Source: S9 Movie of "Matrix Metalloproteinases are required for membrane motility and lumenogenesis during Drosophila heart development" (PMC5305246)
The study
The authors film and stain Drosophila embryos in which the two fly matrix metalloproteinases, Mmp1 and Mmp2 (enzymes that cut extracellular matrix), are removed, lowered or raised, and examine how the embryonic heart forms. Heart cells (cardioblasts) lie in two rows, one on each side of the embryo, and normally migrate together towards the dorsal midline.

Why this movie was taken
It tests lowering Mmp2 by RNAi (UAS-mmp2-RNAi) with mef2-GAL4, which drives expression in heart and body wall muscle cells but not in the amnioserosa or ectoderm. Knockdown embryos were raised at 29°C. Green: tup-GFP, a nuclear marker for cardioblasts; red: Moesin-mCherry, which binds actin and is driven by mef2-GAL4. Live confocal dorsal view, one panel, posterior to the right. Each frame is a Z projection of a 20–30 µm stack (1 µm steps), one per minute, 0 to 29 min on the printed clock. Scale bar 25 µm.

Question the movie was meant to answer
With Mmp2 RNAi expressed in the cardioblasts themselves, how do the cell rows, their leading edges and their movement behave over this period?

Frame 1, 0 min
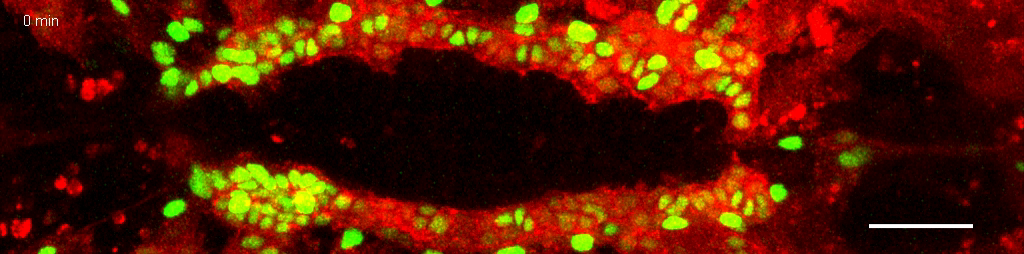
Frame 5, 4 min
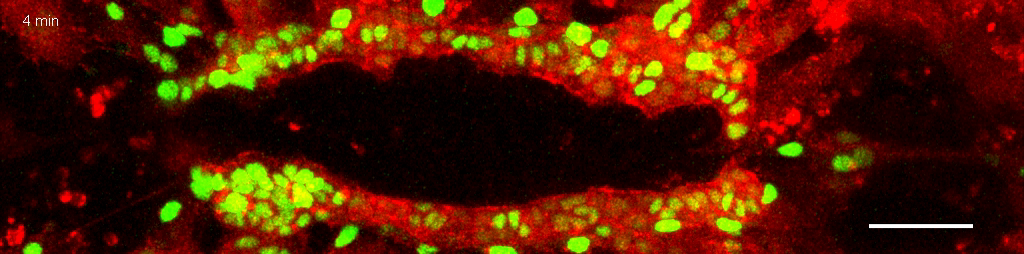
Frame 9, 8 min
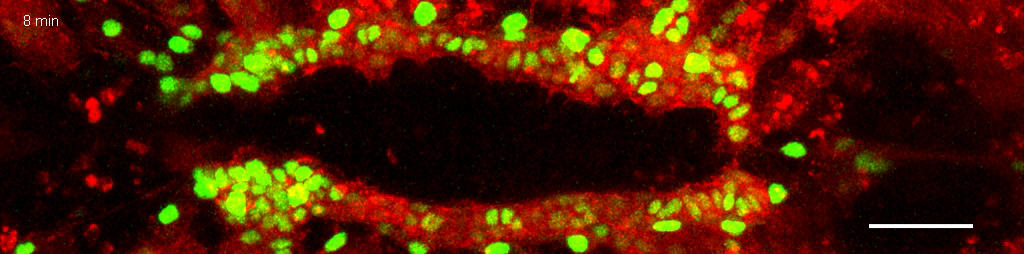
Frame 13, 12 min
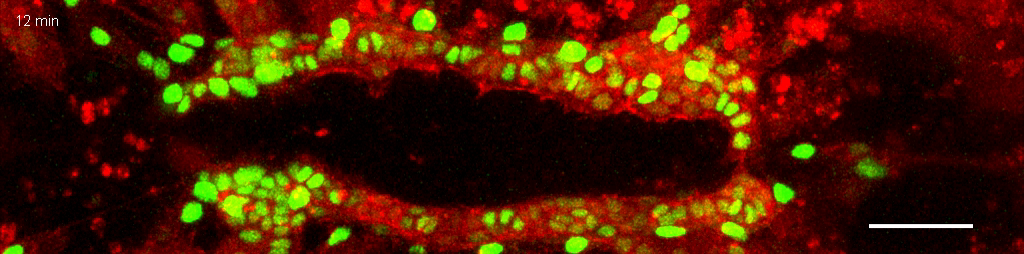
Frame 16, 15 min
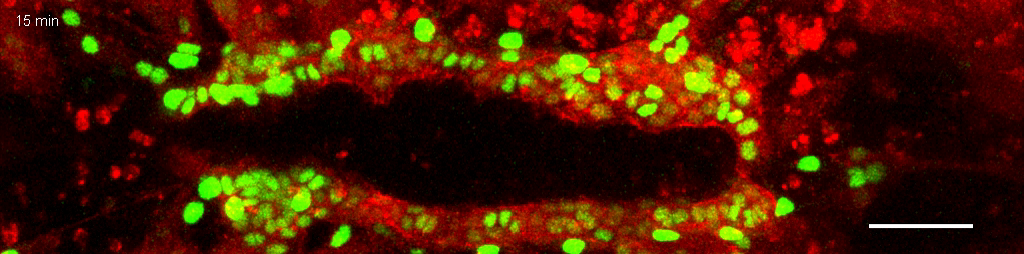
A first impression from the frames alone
Scallops along one row may be the imprint of amnioserosa cells, with a tooth fixed at one position. Seen: the edge forms smooth concave arcs separated by pointed teeth rather than random spikes, and one tooth stays at nearly the same head-to-tail position for over 20 min before blunting. The opposite edge lacks this pattern. Inference: the arcs could be amnioserosa cells bulging against the row, and the teeth points where the row remains attached at their junctions. Uncut matrix could make such attachments persist. Then the teeth would be tethers under tension rather than exploratory protrusions.

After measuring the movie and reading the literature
One persistent heart-row tooth contains a displaced cell
In one fly embryo with lowered Mmp2, one edge of the forming heart is scalloped, and its longest-lived tooth holds a cell nucleus sitting ahead of its row, so it is not an empty tether, but what shapes the other points and hollows is untested.

The deciding tests come first: no amnioserosa or matrix label, no cutting and no depth sections exist for this movie, so the cause of the scallops is untested.

What is seen is real, in one embryo. The upper row has hollows separated by points; the lower is smoother (rms 1.07 against 0.74 um; 10-minute shape autocorrelation 0.49 against 0.21). The main tooth keeps its head-to-tail position in 30 of 30 frames and stands at least 3 um tall in 28 of 30. It is not stationary towards the midline: from 6 to 24 min the tip advanced 5.7 um and the flanking hollows 4.9 um.

The new detail is a nucleus. In 30 of 30 frames the foremost nucleus at this tooth lies more than 2 um ahead of its flanks, median 5.6 um, though 23% of positions along this disordered edge also pass that mark. It sits behind some 6 um of cytoplasm. So this tooth is the front of a displaced cell rather than an empty strand. That displacement made the tooth is inference; a cell pulled ahead by attachment would look the same.

Several results go against a wider claim. Only 3 of 8 points in this movie have a leading nucleus in most frames, and 2 of 17 in four other movies, none of 3 in wild type. Tip and nucleus track each other (r = 0.98), but tip and hollows track equally well (0.98), so that is not evidence of itself. Displaced cells therefore do not explain the scallops.

The uncut-matrix idea is weakened, not disproved. Persistent points occur in all four other movies that could be traced, including wild type and Mmp2 overexpression, and overexpression nearly removes Collagen IV at these cells (Fig 7G). Yet the overexpression tooth has a leading nucleus in only 6 of 21 frames, so it may differ in kind, and Collagen IV is raised in mmp2 mutants (Fig 2G), as that idea requires. Amnioserosa contact remains plausible for the hollows because the paper says cardioblasts touch it early.

Late blunting is at least partly dimming: tooth and nucleus fade more than the row, and a low threshold still finds the tooth.

The source reports clumps and disrupted rows for this genotype (S3 Fig; Fig 6), without scallops or a tooth in what I viewed. The nearest opened paper, on CAP, already describes displaced cardioblasts during migration. What is left as new is a live record of one such cell in one embryo: modest interest.

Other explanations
1. Matrix-dependent tether at an amnioserosa junction (first reader), about 12% for the Mmp2-specific form. FOR: fixed head-to-tail position; cytoplasm ahead of the nucleus; most other points have no leading nucleus, as tethers would not; the paper finds raised Collagen IV in mmp2 mutants (Fig 2G). AGAINST: persistent points also in 1 wild-type embryo (3 points, 1.0-1.1 um) and 1 Mmp2-overexpression embryo (tallest 1.8 um time-mean, against 2.0 here), a genotype with almost no Collagen IV at the cardioblasts (Fig 7G); only 3 weak points (0.3-0.6 um) in the mmp2 mutant. CAVEAT: the overexpression tooth has a leading nucleus in only 6 of 21 frames, so it may not be the same kind of structure. The main tooth advancing with the row does not exclude a tether to a moving amnioserosa.
2. Amnioserosa imprint of the arcs without special tethers, about 55%. FOR: smooth curves; paper states cardioblasts touch amnioserosa early. AGAINST: unlabelled; no line from tooth into gap in averaged red, with no positive control.
3. Displaced cell drawn forward by amnioserosa attachment, about 20%; compatible with the kept claim, not separable here.
4. Ordinary exploratory protrusion, about 10% for the main tooth: too long-lived and broad; possible for smaller spikes such as 116 um.
5. Artefact, under 5% for existence; dimming or focus contributes to late blunting. Tilt may add to the upper-lower difference.
Puncta in the gap: the brightest moves from 66 to about 91 um in 22 min while the tooth stays. Depth and identity unknown, so not decisive.

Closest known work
Nearest: PMC7259718 (CAP in fly heart; opened, passages). Same: displaced or misaligned cardioblasts, already seen during migration; 64% of CAP 42b embryos (n = 115) have heart defects. Differs: gene and fixed tissue; no live edge contour.
PMC5305246 (source; opened, passages). Same: clumped, disordered rows in this genotype. Differs: tooth and scallops not described in what I read.
PMC3305622 (integrins in cardioblasts; opened, passages). Same: cardioblast displacement, less leading-edge activity, integrin label in amnioserosa. Differs: no scallops or tethers in the passages read.
PMC11698496 (blood-niche migration; opened, passages): neighbouring tissues steer migration beside cardioblasts; no scallops in passages read.
PMC9148979 (amnioserosa pulls epidermis; not opened, search abstract only).
Left as new: a 30-min live record of one displaced cell occupying a persistent tooth in one Mmp2-RNAi embryo.

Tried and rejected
- All points as advanced cells: rejected. A leading nucleus in most frames at 3 of 8 points here and 2 of 17 elsewhere.
- Tip-nucleus correlation of 0.98 as evidence: dropped as non-specific, because tip and arc line also correlate 0.98.
- S10 tooth as the same nucleated structure: not supported (6 of 21 frames).
- Strand from tooth into gap in averaged high-gain red: none seen; weak null, no positive control.
- Blunting as release: not shown; the tooth and its nucleus dim together.
- Edge against nuclear front, shift test: 0.58 with null 95% 0.30, but part of this is the main tooth (0.39 without it), and the search began at the edge.
- S6 statistics are affected by its row gap and missing nuclei (1 point measurable in 0 of 30 frames).
- S8 edge tracing leaked, excluded. Single-frame point counts were noisy in early frames and not used.
- One embryo per genotype, at different closure stages and gains: no genotype statistics drawn.

